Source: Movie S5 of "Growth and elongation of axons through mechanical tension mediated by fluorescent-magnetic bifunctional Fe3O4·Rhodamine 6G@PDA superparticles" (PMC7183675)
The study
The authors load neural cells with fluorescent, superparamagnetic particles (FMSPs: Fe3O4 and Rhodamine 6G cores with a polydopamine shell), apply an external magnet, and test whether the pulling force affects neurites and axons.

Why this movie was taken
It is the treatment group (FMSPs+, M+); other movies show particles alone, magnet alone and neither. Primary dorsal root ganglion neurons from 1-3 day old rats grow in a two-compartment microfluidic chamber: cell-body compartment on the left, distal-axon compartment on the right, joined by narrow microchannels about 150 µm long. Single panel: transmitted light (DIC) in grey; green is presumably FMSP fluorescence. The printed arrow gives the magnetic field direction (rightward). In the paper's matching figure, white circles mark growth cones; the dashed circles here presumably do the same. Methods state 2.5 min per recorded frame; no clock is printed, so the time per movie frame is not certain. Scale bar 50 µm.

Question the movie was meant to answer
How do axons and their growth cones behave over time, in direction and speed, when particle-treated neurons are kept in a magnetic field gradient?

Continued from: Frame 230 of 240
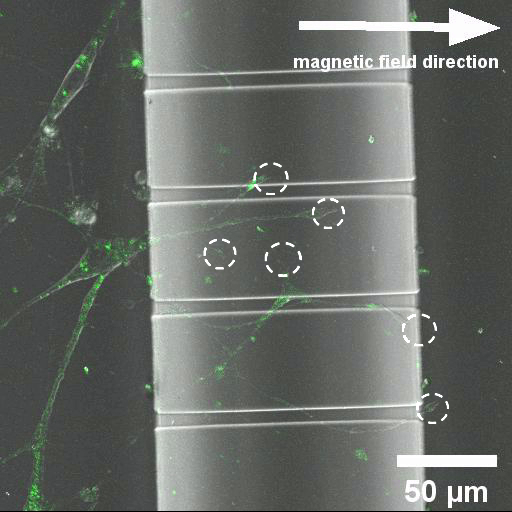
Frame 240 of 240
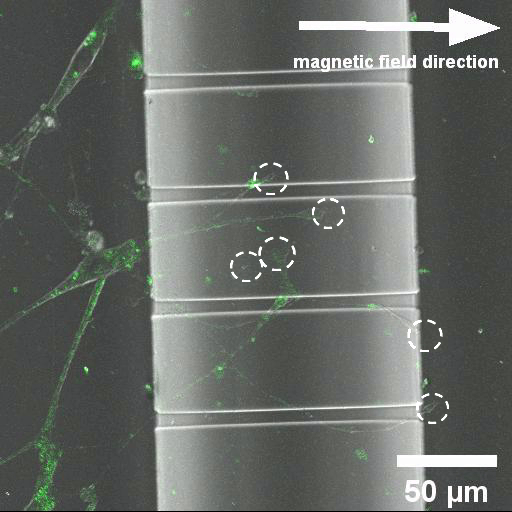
The fine second process turns back distally after a detour across the field, so its tip is still steering itself. Its marker covers about 15 µm net (near 36 µm/h at 2.5 min per frame) and ends beside the growth cone from the bundle. That cone gains only about 4 µm, again slightly backward, but its FMSP load now stretches from the channel edge toward its marker, probably as adhesion there loosens. The third growth cone slows to about 10 µm/h as it enters the distal compartment; the upper and lower axons stay paused.

The loaded cell body's distal end broadens and blunts just short of the wall. Its round neighbour moves about 13 µm, mostly across the field, to meet it, leaving a granular patch behind. Being drawn distally, as I suggested, is thus too simple; adhesion or migration could act. The spindle-shaped cell glides another 11 µm along its neurite, and the broad loaded body keeps climbing the bundle, so whole cells as well as axons are moving.

Overall, several tips advance distally, but turns, pauses and retractions persist under the same field. Only comparison with the control movies can show whether magnetic pull adds speed or bias.

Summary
Dorsal root ganglion neurons extend axons when growth cones pull on the substrate and microtubules and membrane fill in behind. FMSPs inside these cells could let a magnet add tension to that system. At 2.5 min per frame, the movie spans about 10 h.

By frame 71 (about 3 h), the upper and lower axons had advanced roughly 38 and 45 µm distally. The upper added about 7-10 µm by frame 90, then paused and lost about 15 µm by the end, its tip becoming a FMSP-filled bulb. The lower reached the distal compartment near frame 126 (5 h), then stalled and slipped back slightly. The third growth cone first followed the lower axon, then crossed open substrate and reached the distal wall near frame 230 (9.5 h), slowing from about 40-50 to 10-20 µm/h.

Other FMSP-loaded tips joined later: one climbed the bundle from the field's edge (frames 33-118) before turning distally, two emerged near the loaded cell body, and a second tip split from the upper axon (frame 174) and withdrew (frame 199). They turned repeatedly, with bursts up to 65-70 µm/h. That cell body drifted distally, with proximal slips near frames 105 and 189-199. Adhesion, contact with other axons and neurite tension probably shaped these paths.

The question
The movie answers partly. Most marked growth cones made net distal progress, commonly at 15-45 µm/h, in bursts separated by pauses (frames 1-126). Direction was not fixed by the field: loaded tips turned across it (frames 143-156 and 199-240), and both leading axons lost ground (frames 189-211). The first three marked axons slowed with time. In the three control movies, marked tips measured the same way made similar short runs (fastest 25 min about 33-54 µm/h where they moved, against 22-70 here). Six longer control tracks netted only about 0-12 µm/h distally, often after turning back, against 3-21 µm/h for the five tips followed here for over 5 h, and two tips here, but none of the marked control tips, reached the distal compartment. That fits more persistent distal growth rather than faster growth. It is not proof: there is one movie per group, markers were hand-picked, interpolated between set positions and sometimes without a clear growth cone, and starting positions and neighbouring axons differ. Blind tracking of many axons per group, in replicate chambers, is needed.

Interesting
1. The loaded cell body and its round neighbour often shifted together, in both directions (frames 61, 122, 189-230), though not always (frames 105-118). Neurite tension may move somata and outweigh magnetic pull. The movement is clear; the cause is moderately likely to be tension. Laser-cutting single neurites, or switching the magnet off and on, would separate the two.

2. Whole FMSP-loaded cells also migrate. A spindle-shaped cell with a clear nucleus glided about 45 µm along a neurite, obliquely to the field (frames 189-240), and a broad loaded body climbed the bundle (frames 220-240). Schwann cells are known to migrate along axons in ganglion cultures (PMC3241675), so some marked loaded bodies may be glia, mixing two cell types in the tracks. The movement is certain, the identity probable at best. Live nuclear dye, with S100 and βIII-tubulin staining afterwards, would tell.

3. Neurites crossed channels and the areas between them without being confined (frames 126-240). They may be squeezing beneath poorly sealed walls, where confinement could alter adhesion and speed. The crossing is certain, and happens in the control chambers too; the route is a guess. Confocal z-stacks with a membrane dye, and well-sealed chambers, would test it.

